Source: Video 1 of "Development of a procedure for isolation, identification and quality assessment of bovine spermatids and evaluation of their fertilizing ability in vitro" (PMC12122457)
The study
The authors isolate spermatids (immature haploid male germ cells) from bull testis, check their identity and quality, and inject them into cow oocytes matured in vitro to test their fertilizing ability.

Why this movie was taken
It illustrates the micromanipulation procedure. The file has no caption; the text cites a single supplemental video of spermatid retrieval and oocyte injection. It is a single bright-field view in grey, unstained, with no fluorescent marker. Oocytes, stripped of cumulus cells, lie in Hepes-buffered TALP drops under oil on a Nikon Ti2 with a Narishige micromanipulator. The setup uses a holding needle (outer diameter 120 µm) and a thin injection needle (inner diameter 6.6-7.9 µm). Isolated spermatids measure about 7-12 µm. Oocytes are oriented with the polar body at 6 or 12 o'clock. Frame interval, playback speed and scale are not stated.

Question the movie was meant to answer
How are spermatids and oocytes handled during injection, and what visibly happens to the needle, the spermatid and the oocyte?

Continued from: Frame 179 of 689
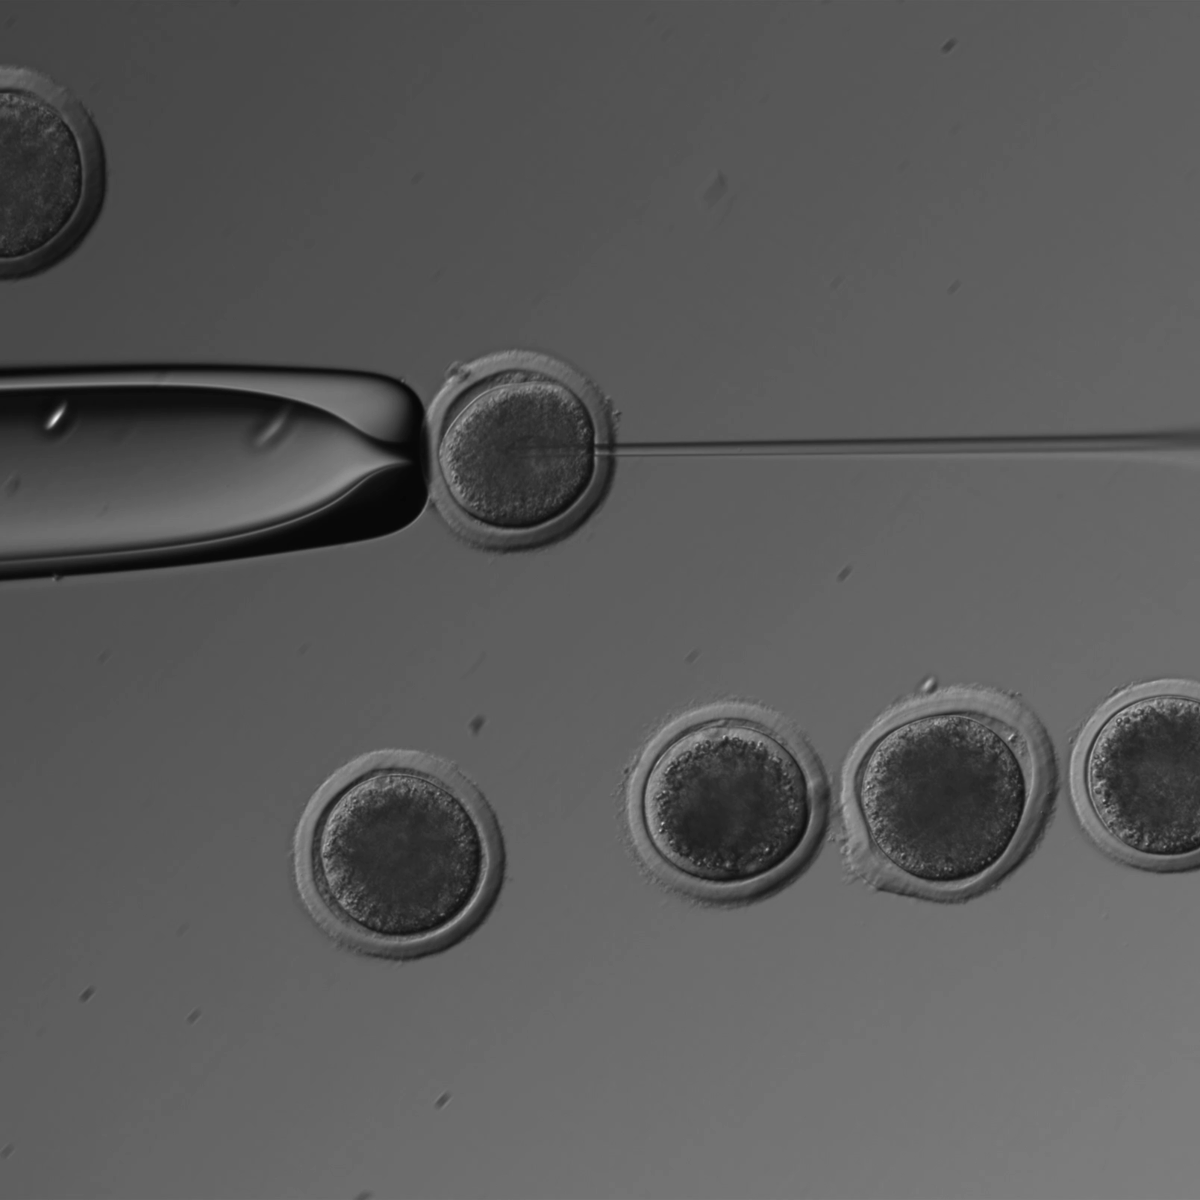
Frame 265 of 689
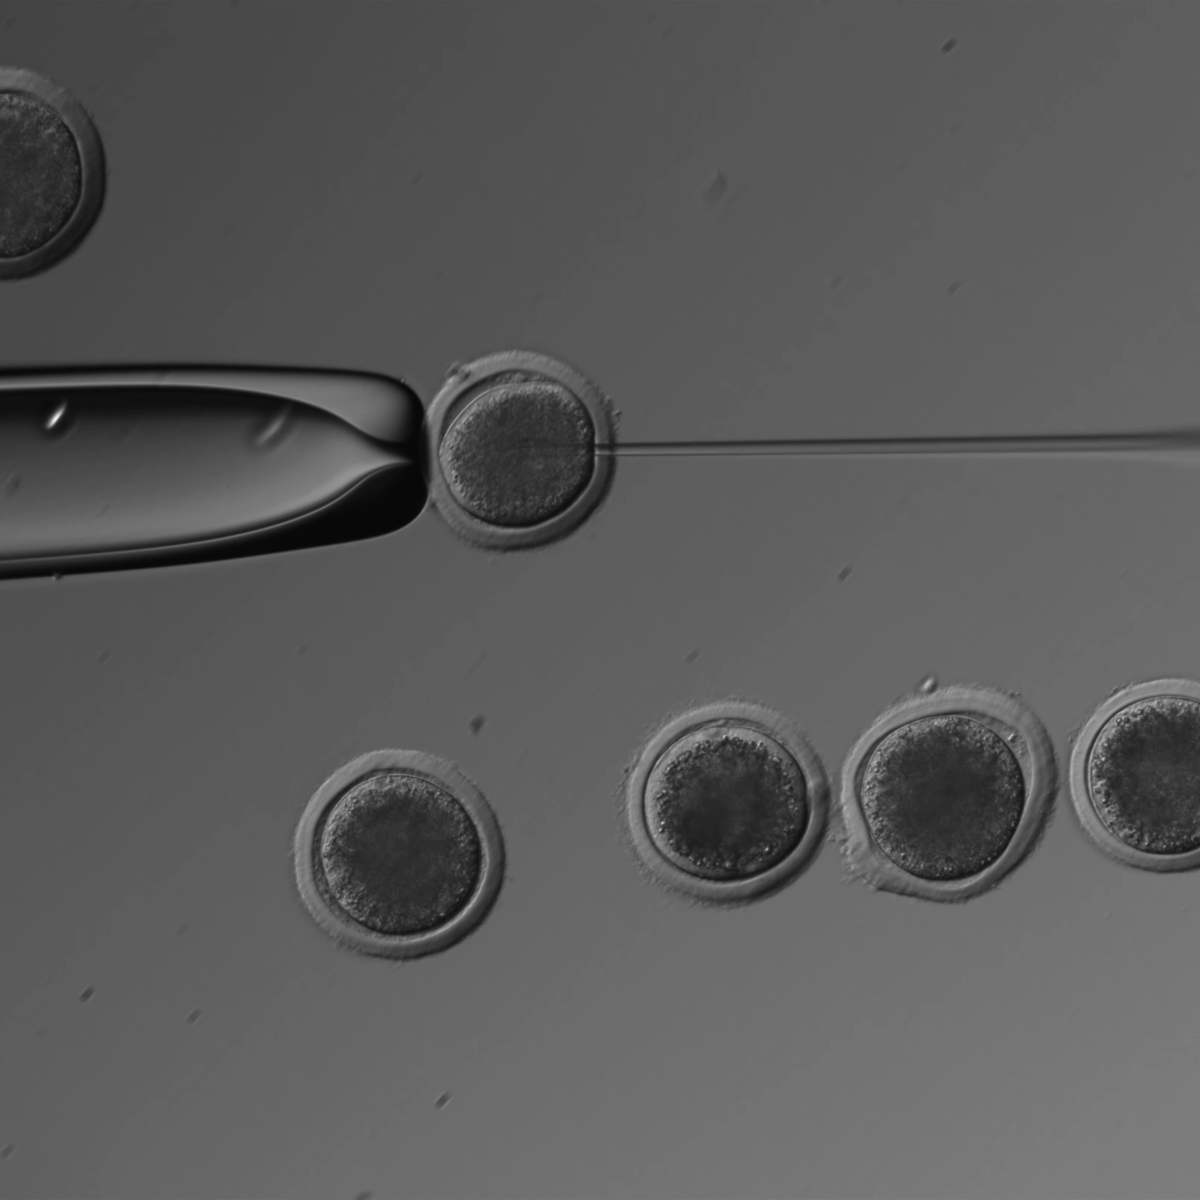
The oocyte holds a steady shape while the operator checks the flow inside the needle. After the injection pulse, from about frame 180 to 212, a faint boundary near the tip and a tiny particle further up the shaft both move away from the egg together, by nearly two fifths of the ooplasm's diameter. The column has therefore been drawn back slightly, probably to stop the outflow; in volume this is only about 0.2% of the egg. It creeps part of the way back and is nearly still by about frame 260. No granular plug or cell-sized body re-emerges into the visible shaft, but one drawn back this little would remain hidden inside the egg, so the injected body could lie at the tip or just within it.

The zona stays almost round, the ooplasm keeps its outline and perivitelline space, and the needle's faint outline still ends near mid-ooplasm. The pale patch and the displaced granules beside the shaft persist, as expected if the jet rearranged viscous cytoplasm. The absence of swelling, collapse or leakage fits the tiny volumes moved and an oolemma sealed closely around the glass.

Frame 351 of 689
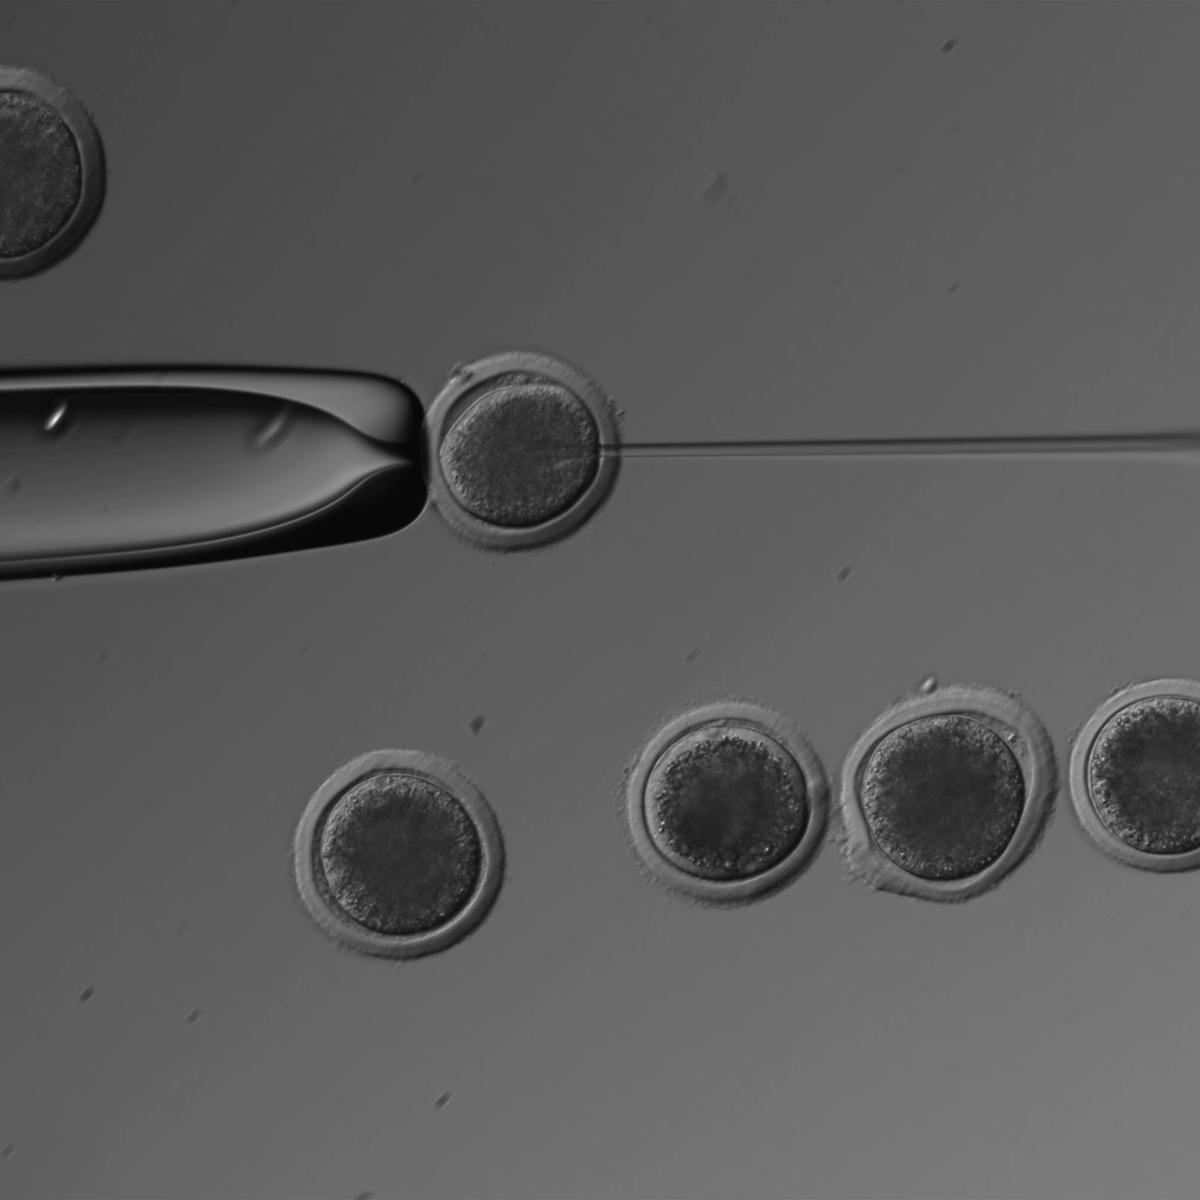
The injection needle has begun to withdraw, and the oocyte follows it slightly through friction or adhesion along the shaft. Egg and needle stayed still until about frame 320. By frame 351 a mark on the shaft has moved outward by about 15% of the ooplasm's diameter, which rules out late elastic recovery as the main cause. The zona and the needle-facing ooplasm edge move outward with it, but only by about 2% of the ooplasm's length, so the glass mostly slides through.

The tip remains well inside the ooplasm, a little under half-way from the needle-facing edge to the far side. A short, pale streak has appeared beside the shaft, between the tip and that edge. It is probably cytoplasm sheared or disturbed by the earlier jet and the retreating glass; a small focus change could contribute. The ooplasm outline stays continuous, with no visible leakage, so the opening in the oolemma is narrow or well sealed around the shaft. The fluid column inside the needle moves with the glass and does not flow separately, so nothing is being injected or drawn up in this interval.

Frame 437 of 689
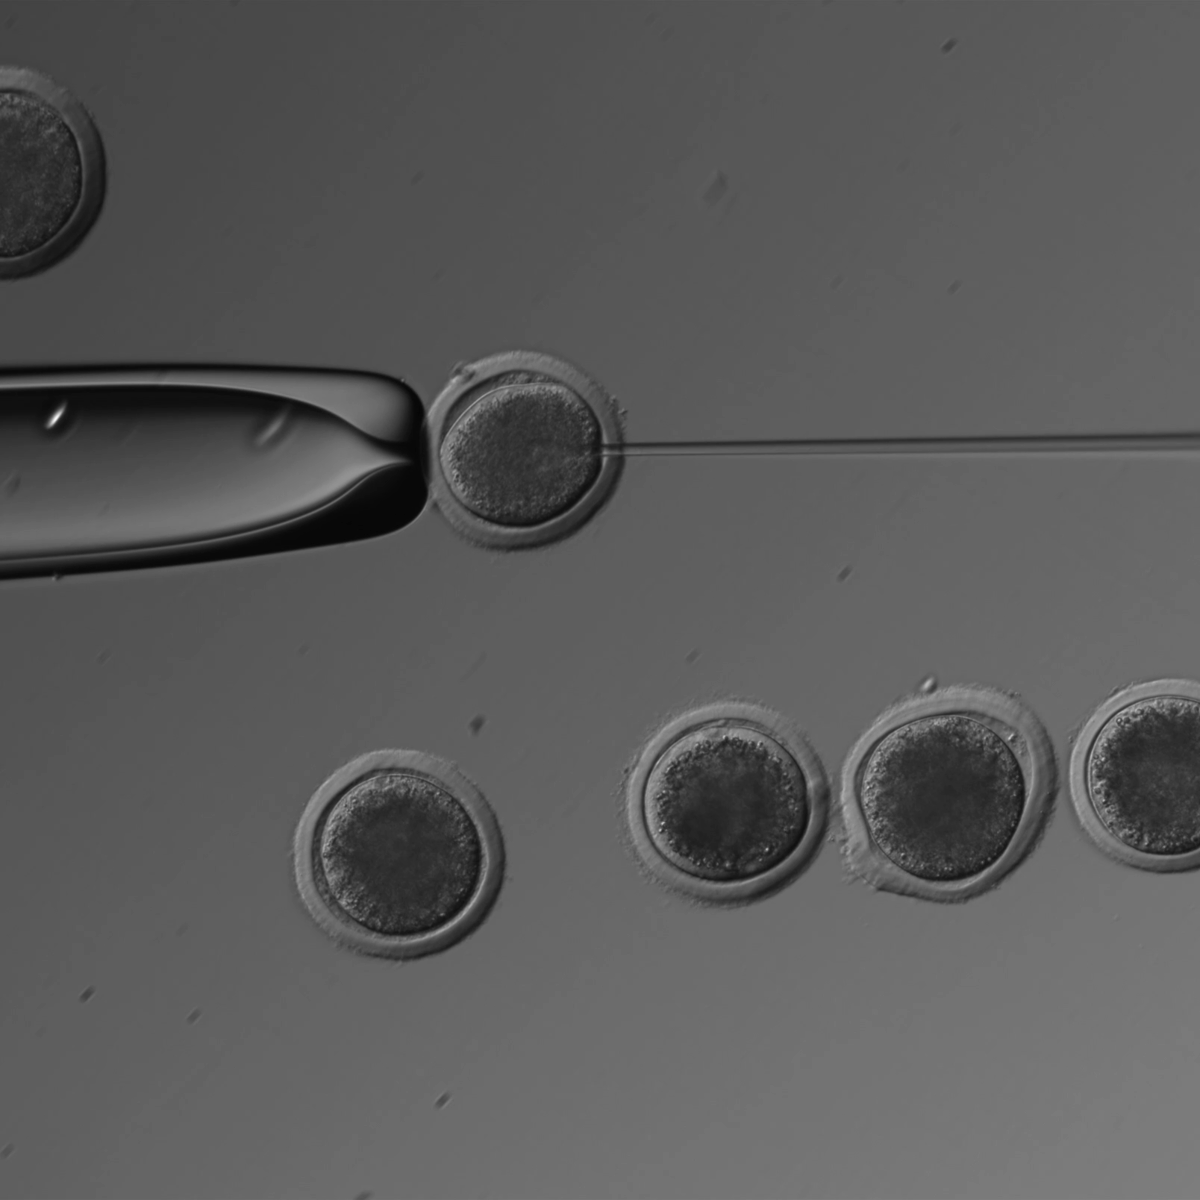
The operator pauses the retreat to push fluid into the egg a second time, then draws the needle out through the ooplasm. The needle moves only a little more before stopping at about frame 360. From about frame 368 a tiny particle in the shaft, and a faint boundary inside the egg, move toward the tip together, and inward flow is still visible near frame 415. As it reaches the tip, at about frames 377-397, a pale round spot roughly 5-6 µm across (by the ooplasm scale) forms there and a darker arc opens around it. This second push would expel whatever had been drawn back after the first.

The needle starts outward again at about frame 395, and by frame 437 its tip lies only a short way inside the needle-facing edge. The pale spot stays behind, so it is not part of the needle. It could be the deposited spermatid, injected medium or disturbed cytoplasm. A similar small spot was present near that place before the needle entered, so I cannot identify it as the cell. The zona is drawn outward very slightly, the ooplasm barely changes shape, and granules fill most of the needle's path, as expected of viscous cytoplasm closing behind the glass. No leakage or collapse is visible.

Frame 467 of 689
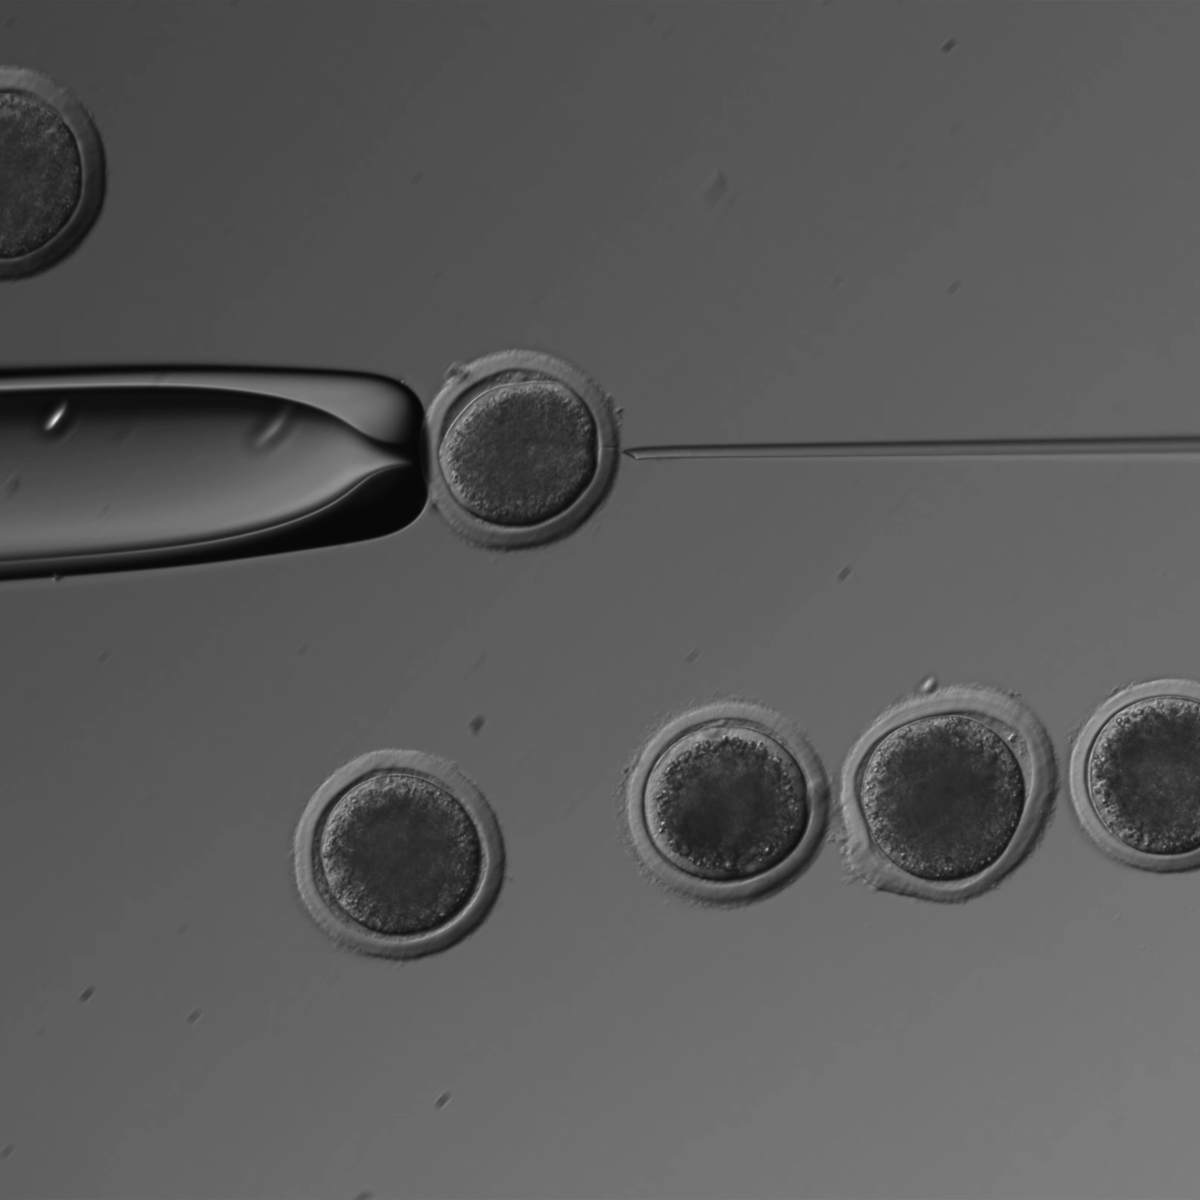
The oocyte is now free of the needle and keeps its shape without a plug in the entry point. The tip leaves the ooplasm early in the interval, slides out through the zona, and by about frame 462 its bevel sits just outside the coat. The needle-facing zona and ooplasm edge then settle back by a few percent of the ooplasm's length, which supports the earlier reading that the retreating shaft was dragging the egg outward.

A fine line still crosses the zona along the needle's path, probably the slit left in this acellular matrix, which has no membrane to reseal. The ooplasm edge beneath is continuous, with no escaping granules or shrinkage, so the oolemma has closed well enough to hold the cytoplasm. In other eggs, calcium-driven vesicle fusion patches such wounds within seconds.

The needle comes out without the body it carried in just behind the bevel. That body was last seen running into the egg, and nothing like it has travelled back up the visible shaft since. It has therefore most likely been left in the ooplasm, although the dark, granular cytoplasm prevents me from recognizing it there.

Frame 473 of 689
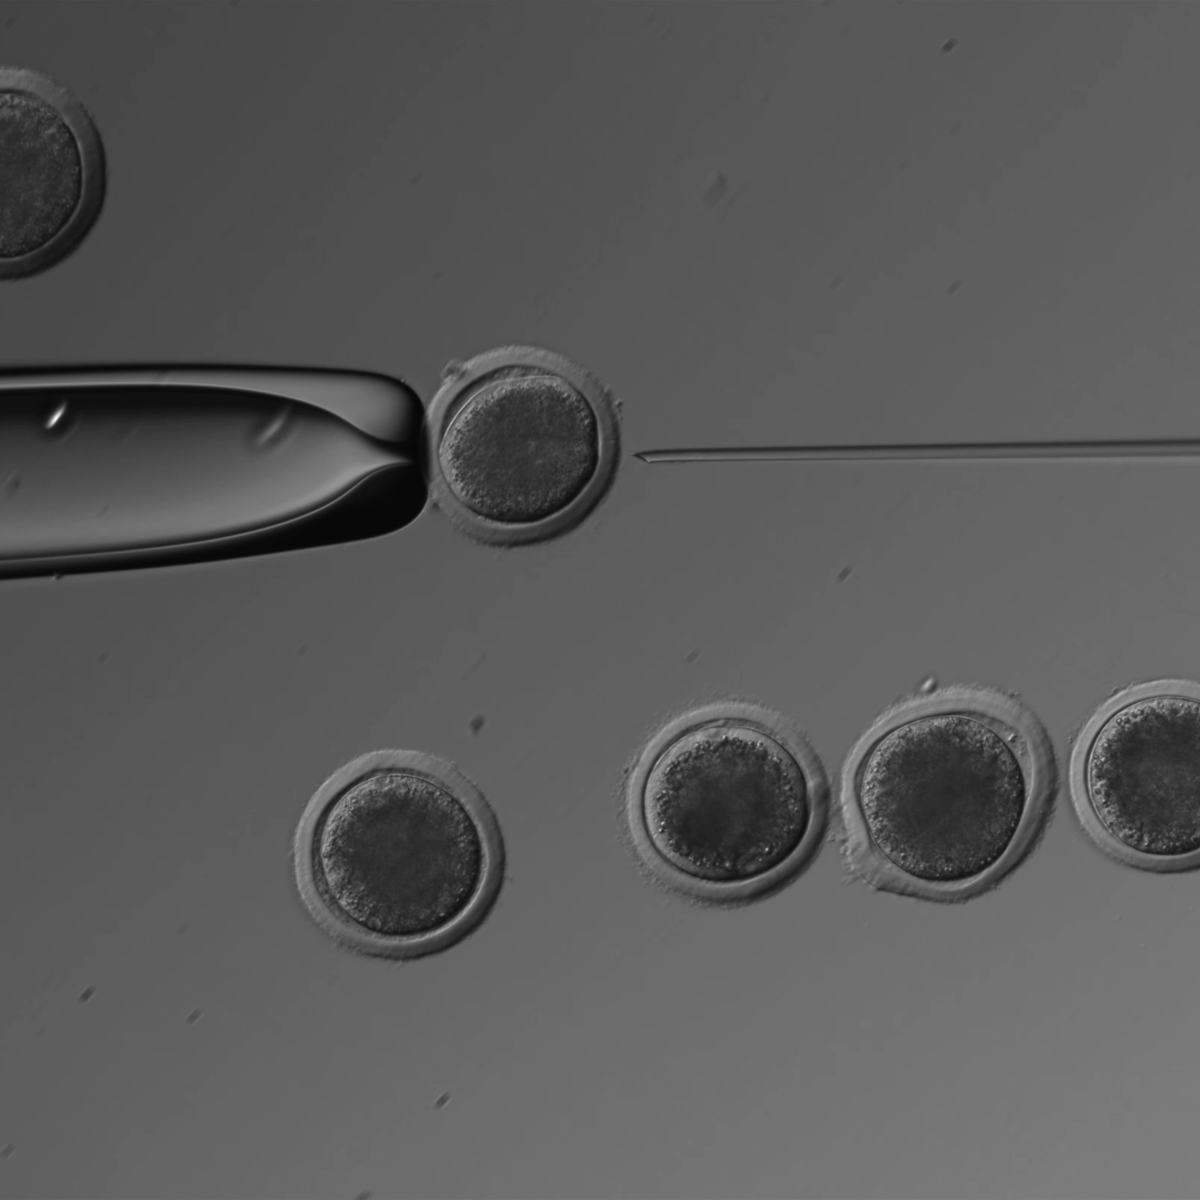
The oocyte stays intact now that the needle has left it, and it behaves as one unit: zona, perivitelline space and ooplasm shift together by a little over 1% of the egg's diameter toward the presumed polar-body side, in an abrupt step at about frames 467-471. The free oocytes stay put, so this is not stage drift, and the holding pipette does not move as far. The egg is probably resettling against the pipette because the needle no longer braces it, perhaps helped by eased suction. It is not a shape change by the cell itself.

The needle has backed a little farther from the coat, with no cytoplasmic thread, granules or cell following it. The ooplasm edge remains smooth at the entry side. The slit-like line across the zona is fainter but still present, so the matrix has not rejoined. This short interval agrees with an oolemma that has resealed after injection, but cannot test egg activation.

